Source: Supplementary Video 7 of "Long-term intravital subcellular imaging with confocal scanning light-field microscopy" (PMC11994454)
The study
The authors build a 3D fluorescence microscope, csLFM, which adds line-confocal illumination to scanning light-field microscopy (sLFM), and test it in living mice, zebrafish larvae and Drosophila.

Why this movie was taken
It is the voltage-imaging test. An awake adult female fly (TH-Gal4 x UAS-pAce) is mounted with its legs free and the back of the head opened. Almost all dopaminergic neurons carry the voltage indicator pAce, whose fluorescence reports membrane voltage. Volumes are taken about 100 µm deep at 150 per second (about 6.7 ms each). The file opens with a title card; the last frame is one grey 3D rendering in a white box, with a clock in ms (107 ms) and a 60 µm scale bar. The paper compares sLFM with csLFM on this sample; the layout of the middle of the movie is not known. Detected spikes are marked by a shining colour. A section on voltage propagation uses frames interpolated between the recorded ones, so its clock can be finer than the recording.

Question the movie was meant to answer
What voltage signals can be seen in these neurons, where and when, and does the imaging method affect what is seen?

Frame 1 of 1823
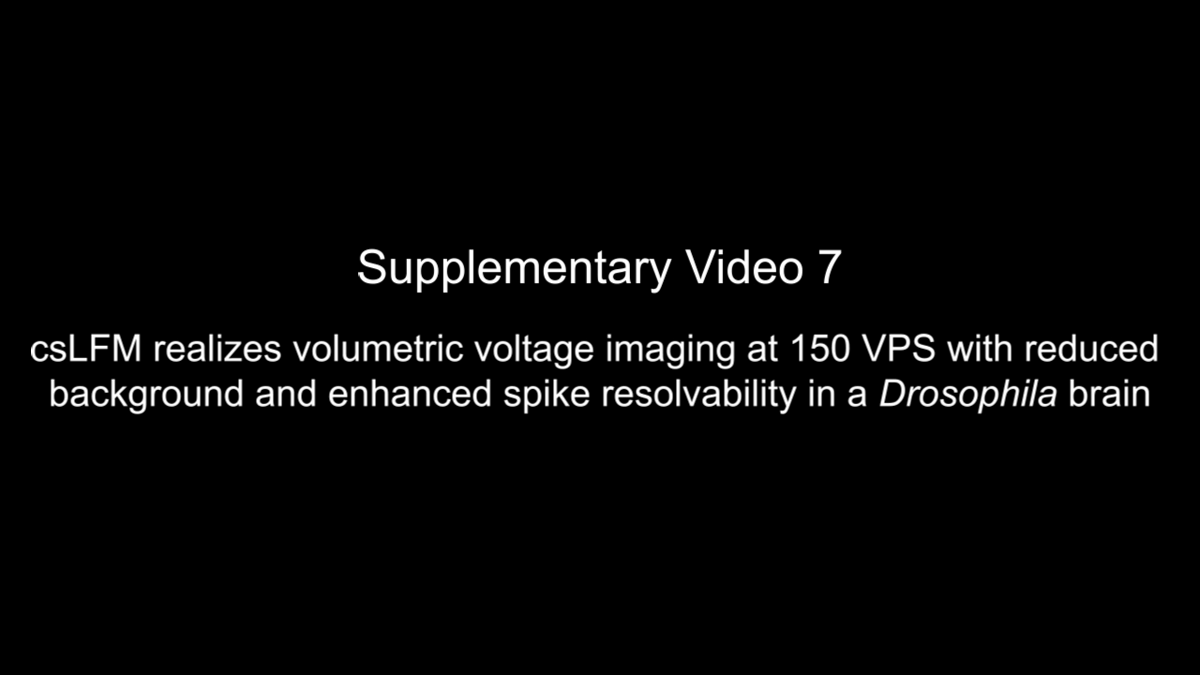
The system is the dopaminergic network of an awake fly's brain, whose electrical state cannot be judged yet because this frame is only a title card. TH-Gal4 uses the regulatory region of the gene for tyrosine hydroxylase, the enzyme that begins dopamine synthesis, to drive pAce in most of these neurons. In other work, they form small clusters of cell bodies in the brain's outer rind and send neurites into the central neuropil, where broad arbors release dopamine to adjust learning, arousal and movement.

Fly neurons are typically unipolar: synaptic inputs and spikes arise along the neurite, and the spike usually reaches the soma passively and weakened. pAce sits in the membrane, where a voltage-sensing rhodopsin changes the brightness of a fused fluorescent protein; in this version, depolarization brightens it. It therefore reports voltage directly, without the lag of calcium signals.

The experiment asks which cells and processes depolarize, when, and whether spread along a neurite can be followed. Spikes often last only a few milliseconds, so one volume per 6.7 ms may catch each in only one or two samples. Out-of-focus fluorescence would also dilute small voltage changes; the card's claim of reduced background and better spike resolvability remains to be tested.

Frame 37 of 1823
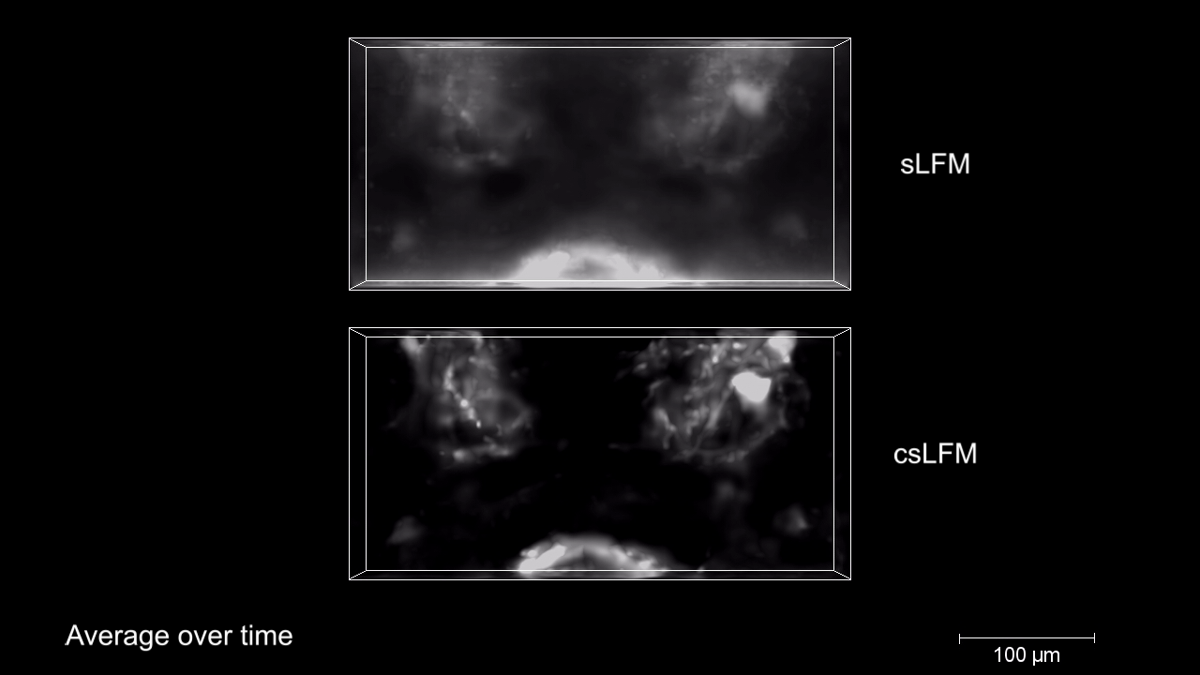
The dopaminergic network now appears as standing anatomy, not activity: averaging over time blends millisecond spikes away, so brightness mainly reflects how much pAce membrane is packed into each place. Labelled tissue forms two lateral territories flanking a nearly empty midline, plus a bright arch at the midline on the opposite edge. csLFM resolves branching neurites and a beaded strand in the lateral territories; the beads are probably varicosities, the swellings where such axons often release transmitter, though a row of small somata is possible. One side also holds a compact mass roughly 25 µm across, too large for a typical single fly soma, so probably a cell cluster or dense arbor, and autofluorescent tissue is not excluded. The arch could be central neuropil, but this view cannot identify it.

In sLFM, haze fills the midline gap and veils the fine neurites. That unmodulated light would dilute fractional voltage changes, supporting the background claim; spike resolvability remains untested.

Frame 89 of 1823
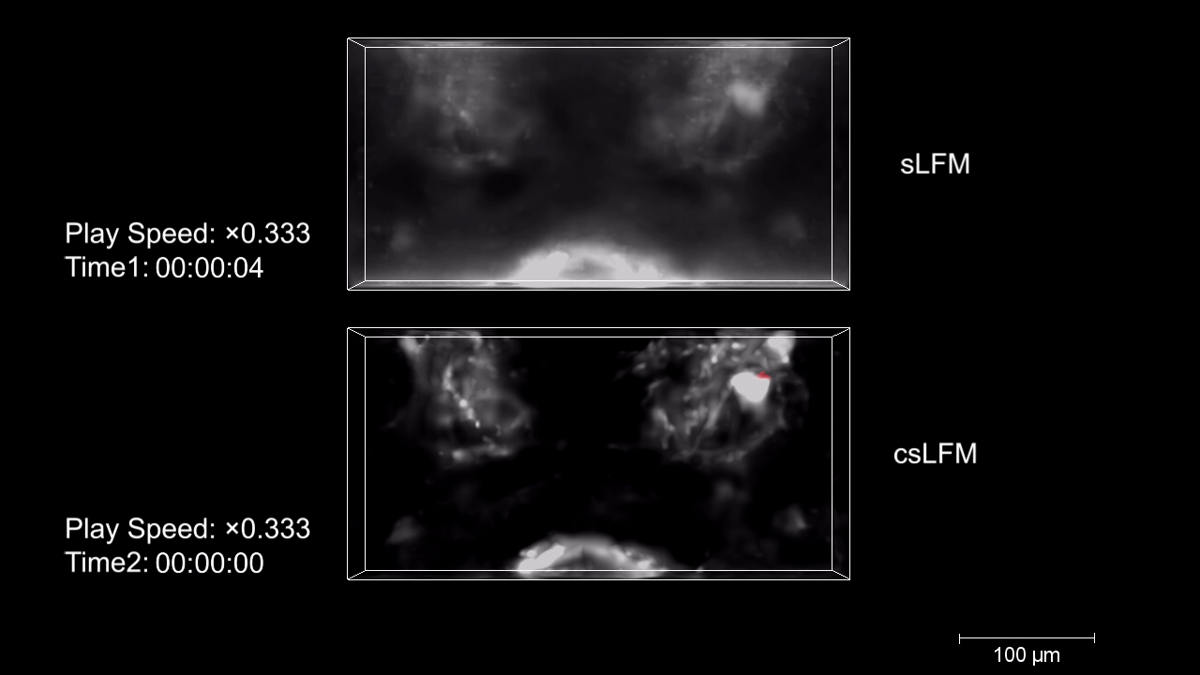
A small part of the dopaminergic network is now marked as spiking in csLFM: a patch roughly 10 µm long at the edge of the compact mass, while the rest of that mass, the beaded strand and the opposite territory stay unmarked. If the detection is right, membrane there depolarized briefly, as voltage-gated sodium channels opened, and pAce brightened. Such a small site probably belongs to one neurite or soma rather than a whole cluster firing together. That makes labelled neuronal membrane at this edge likelier, though a process lying above or below the mass could be the source, and brain movement in an awake fly can mimic a signal at a bright border.

The grey anatomy is unchanged, so it seems to be a fixed backdrop. sLFM shows no mark, but the two clocks differ (4 versus 0), so this is not evidence that it missed the same spike. One mark cannot show propagation.

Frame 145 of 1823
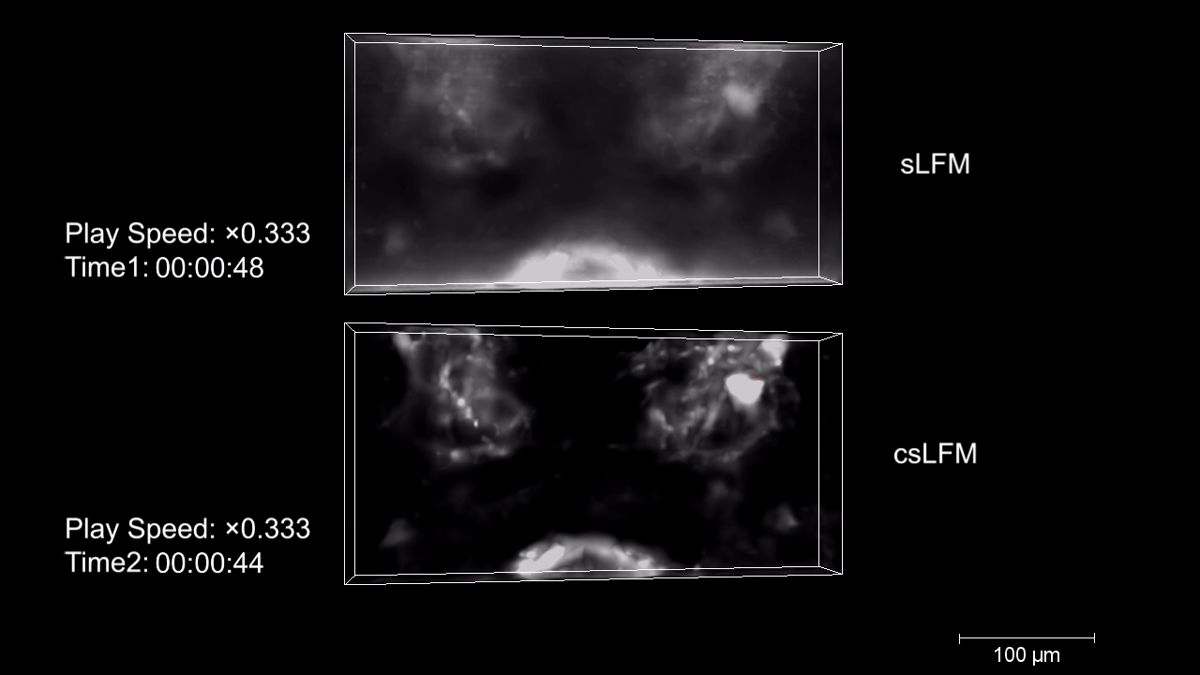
The dopaminergic network now shows brief, recurring activity across separated sites instead of one isolated spot. In csLFM, the edge patch stays marked at nearly constant size until about clock 16. Such steadiness fits a held depolarization or a slightly displaced bright border better than a train of separate spikes. Detection then covers much of the compact mass at 22 and 25, with faint marks on the arch at 22, and clears by 28. It returns at 34 on the upper mass and one end of the arch, takes in both ends at 38, and by 44 only a trace remains.

My earlier preference for one neurite or soma is too narrow for these larger episodes. Many neurons probably depolarized together, perhaps through shared input; in other work, dopaminergic activity across the fly brain rises with walking (PMC10168698). However, awake-brain movement could also brighten several bright borders at once, and some marks follow those borders. No direction of spread is resolved between mass and arch.

sLFM shows only tiny marks, one beside the mass at its clock 26 and one nearer the outer corner at 39. That fits weaker detection through haze, but unmatched clocks prevent spike-by-spike comparison.

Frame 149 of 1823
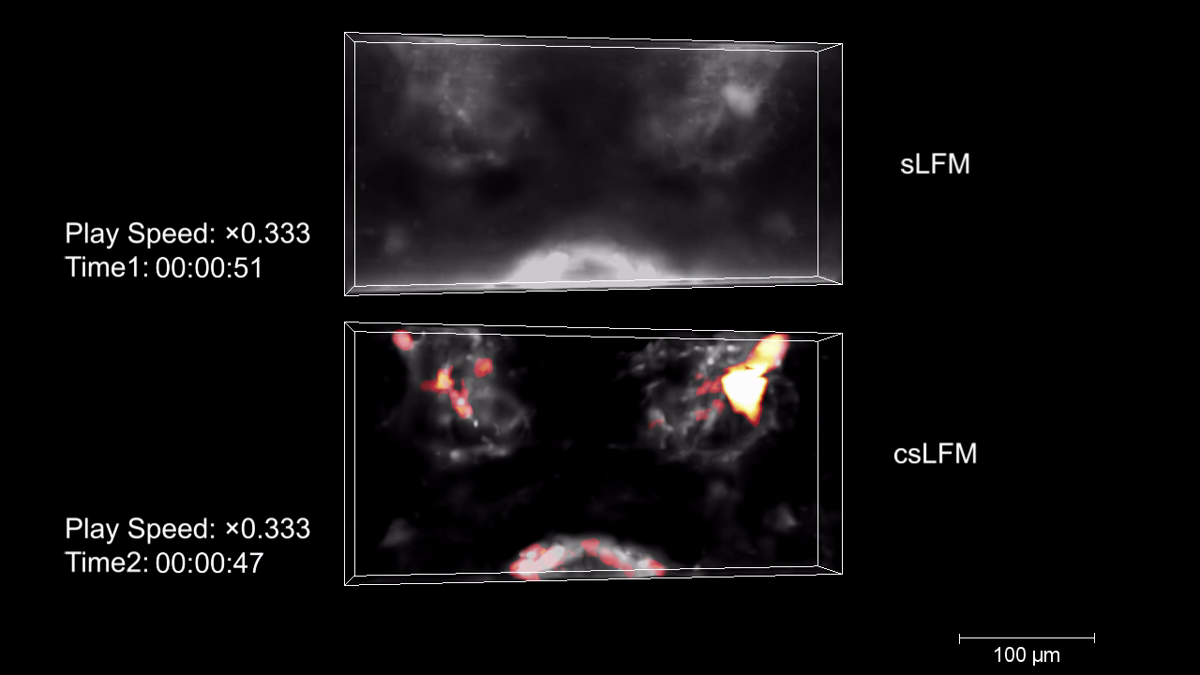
The dopaminergic network now produces its widest episode so far, spanning both lateral territories and the midline arch. Between csLFM clock 44 and 47, marks fill the whole compact mass and extend into the bright structure beside it at the outer corner, with weaker patches on nearby neurites. Across the midline, part of the beaded strand joins for the first time, along with separate spots.

Many neurons probably depolarized nearly together, through shared input or a change in arousal or movement; one neuron's spike is unlikely to explain so many sites. Part of the beaded strand and many neurites remain unmarked, which argues against a uniform brightness fluctuation. Complete filling of the mass also weakens the border-artefact explanation, though brain movement in depth could still contribute. Sites appear together at this spacing, so no origin or direction of spread can be assigned.

sLFM shows no mark at its clock 51, consistent with haze diluting the signal, but the offset clocks still prevent a direct match.

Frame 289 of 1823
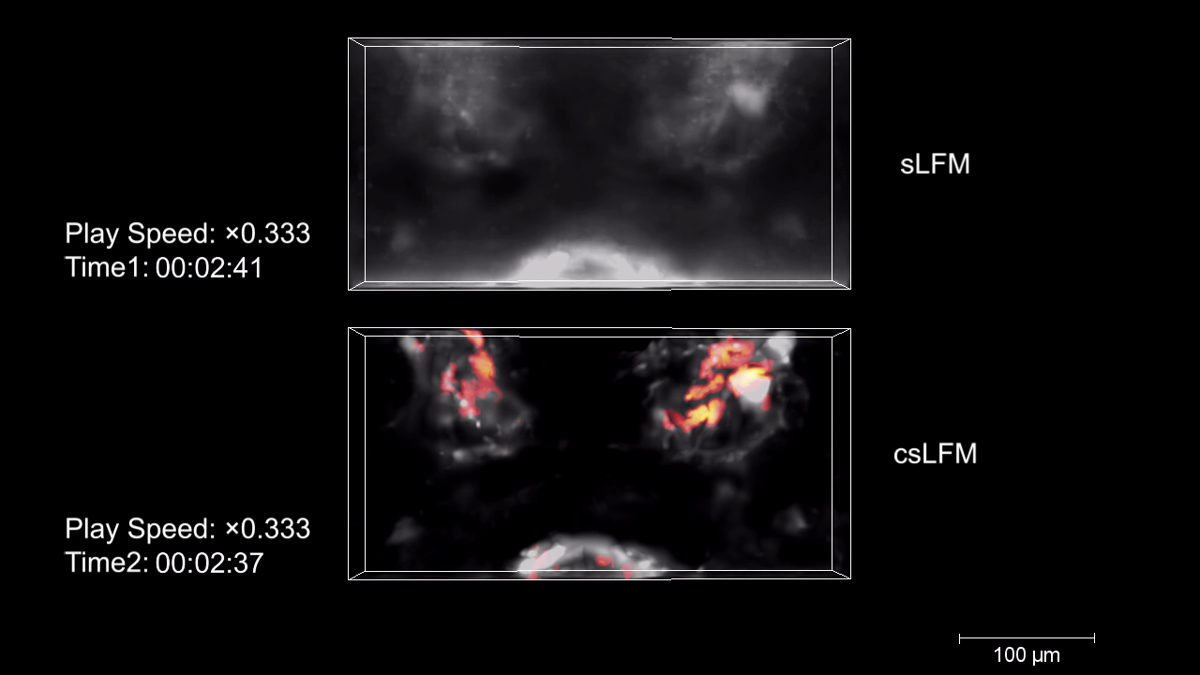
The dopaminergic network passes through repeated, separate episodes with changing membership. In csLFM the wide episode is gone by clock 0:53. The compact mass then fills and clears in five separate bouts, near 1:06, 1:34, 1:53, 2:10 and 2:31, so it does not stay depolarized throughout. Its partners change. Patches across the midline join at 1:31. At 1:53 the mass and arch are marked first, the branching neurites are added at 1:56, and at 1:59 those neurites stay marked while the mass fades. At 2:31 the mass again fills first; neurites and both ends of the arch follow at 2:34, and at 2:37 both lateral territories light strongly, mainly along branching neurites, while the arch is weak.

Different neurons or compartments are therefore probably recruited each time, with an input sometimes shared across the midline. This selectivity argues against uniform brightness drift, though local movement remains possible.

The clock's last field rolls over at 60, so with the stated play speed it probably counts sixtieths of a second. The span is then about 1.8 s, and the mass returns every 0.3 to 0.5 s. Steps of about 50 ms cannot separate single spikes from bursts or show propagation.

sLFM marks the mass strongly at its 1:26, when the csLFM mass is almost unmarked (1:22), and weakly at 2:10. It can therefore detect activity there, but not bout for bout with csLFM.

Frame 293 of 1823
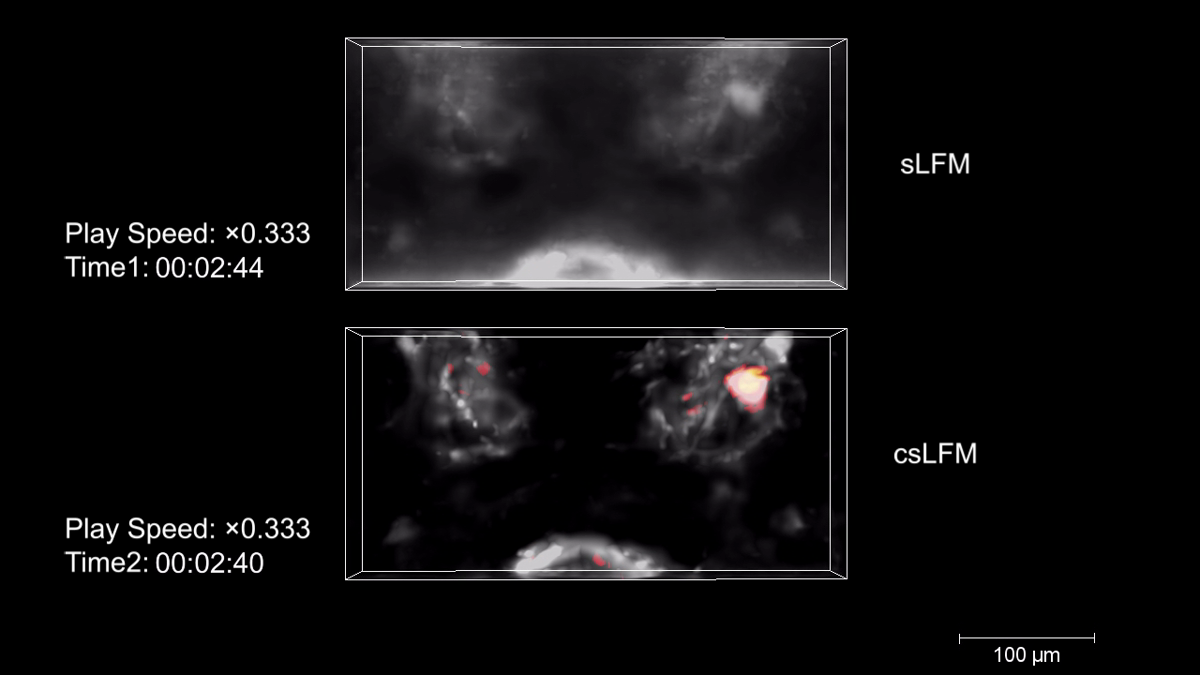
The dopaminergic network's bilateral episode has mostly ended, while the compact mass stays active and recruits more of its membrane. Between csLFM clock 2:37 and 2:40, about 50 ms or seven volumes if the clock reading is right, the branching neurites on both sides lose nearly all their marks. Detection in the mass grows from mainly its upper part to almost the whole structure. The arch keeps mainly one small spot.

The joint loss on both sides fits a brief shared drive ending. The mass is probably a partly separate group that keeps firing, or one whose depolarization decays more slowly; passive filtering into somata could do this, but the mass is not shown to contain them. A single whole-brain movement explains these opposite changes poorly. The order hints at neurites first, then mass, but the mass was already marked, so this is not propagation.

sLFM stays unmarked at 2:41 and 2:44, close to these csLFM times, but a common clock zero is unproven.

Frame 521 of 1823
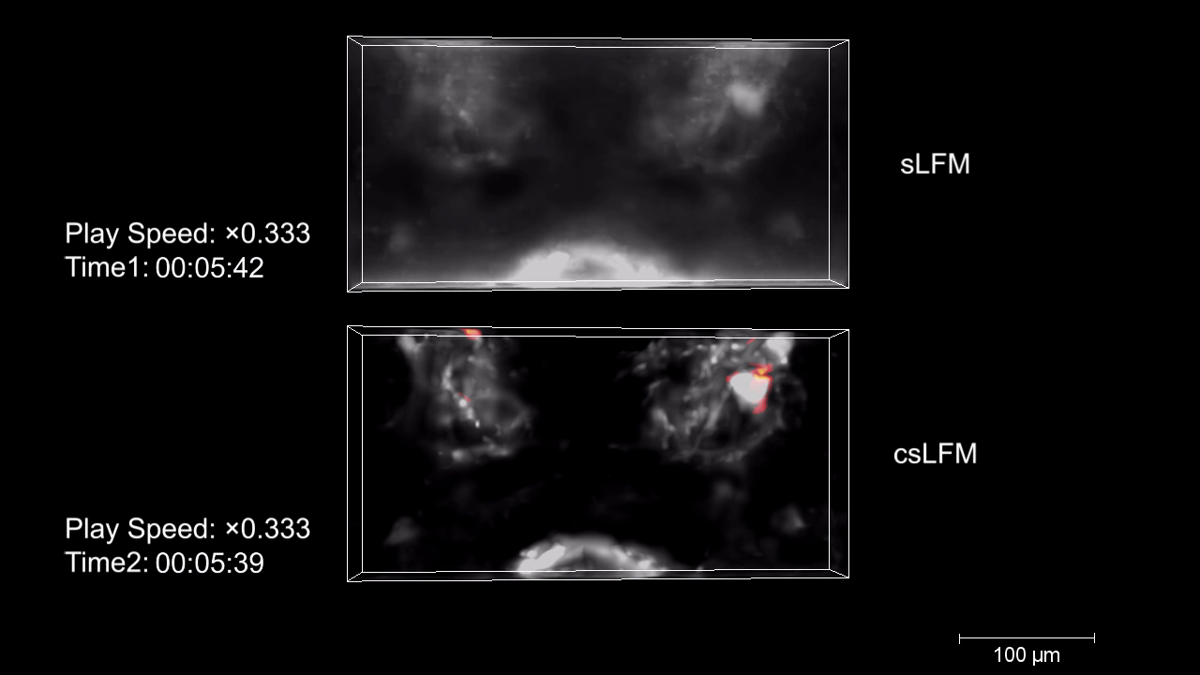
The dopaminergic network stays active in short bouts centred on the compact mass, with no long silence. In csLFM the mass clears by clock 2:50, ending what outlasted the bilateral episode. It then fills in about eight bouts, starting near 2:59, 3:24, 3:34, 3:56, 4:21, 4:46, 4:58 and 5:20, each mostly over within about 0.2 s. Small patches across the midline often join.

Other members are active at different moments. At 4:05 the outer corner and a spot at the opposite corner are marked while the mass is clear, and at 4:52 the arch is marked with the mass clear. At 5:20 the arch is marked intensely, and at 5:23 the mass fills completely together with patches around the beaded strand and less of the arch. Mass and arch therefore probably have partly separate drives that sometimes coincide; the arch led here, whereas the mass led at 1:53 and 2:31.

Almost nothing is marked at 5:30 to 5:36. At 5:39 the mass's upper outer edge and rim return with its interior mostly unmarked, beside a spot across the midline. A readily excited neurite or subgroup fits, as does slight movement at a bright border.

sLFM marks the mass strongly at its 4:55 and 5:17, both when the csLFM mass is clear (4:52, 5:14). Haze therefore does not hide every event, and the two recordings may not be simultaneous.

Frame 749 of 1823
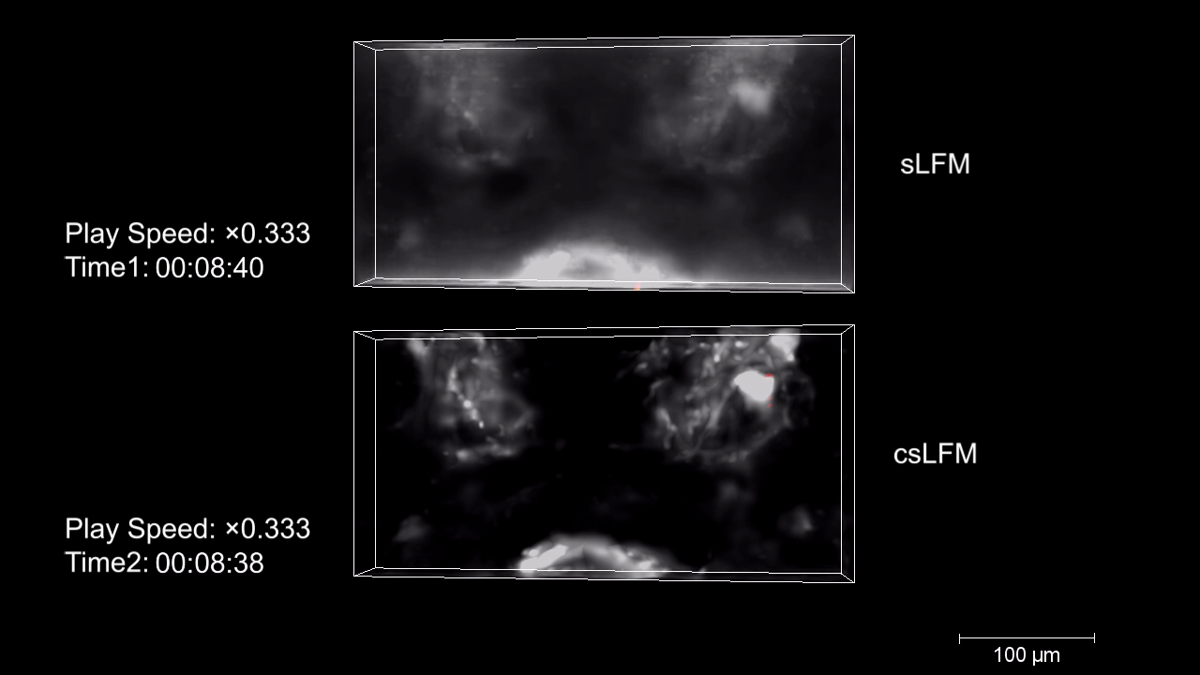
The dopaminergic network keeps cycling through brief episodes in which compact mass, branching neurites and arch take turns and sometimes overlap. In csLFM the mass is marked in eight bouts, near clock 5:42, 6:20, 6:29, 6:51, 7:10, 7:38, 8:13 and 8:32, often with patches across the midline. The arch is marked strongly at 6:07 and 7:23 with little or nothing in the mass's interior.

One sequence is resolved in steps of about 50 ms. At 7:07 the branching neurites on the midline side of the mass are marked with little in the mass. At 7:10 they have cleared and the mass is filled, and at 7:13 it is strongest. Neurites above it follow at 7:20, and the arch at 7:23, when the mass is clear. Even 50 ms is too slow for one spike travelling tens of micrometres, so relay through synapses or staggered bursts is likelier. The order is not fixed: at 1:53 the mass led and the neurites followed, which argues against one hard-wired route.

Rim marks on the mass stay ambiguous, but activity in arch or neurites with the mass clear fits poorly with whole-brain movement.

sLFM marks the mass at its 5:55, when the csLFM mass is also marked (5:52). It marks the arch at 6:20 and the mass with a spot across the midline at 7:28, when the csLFM view shows only its outer-edge site or the arch. Agreement is therefore occasional.

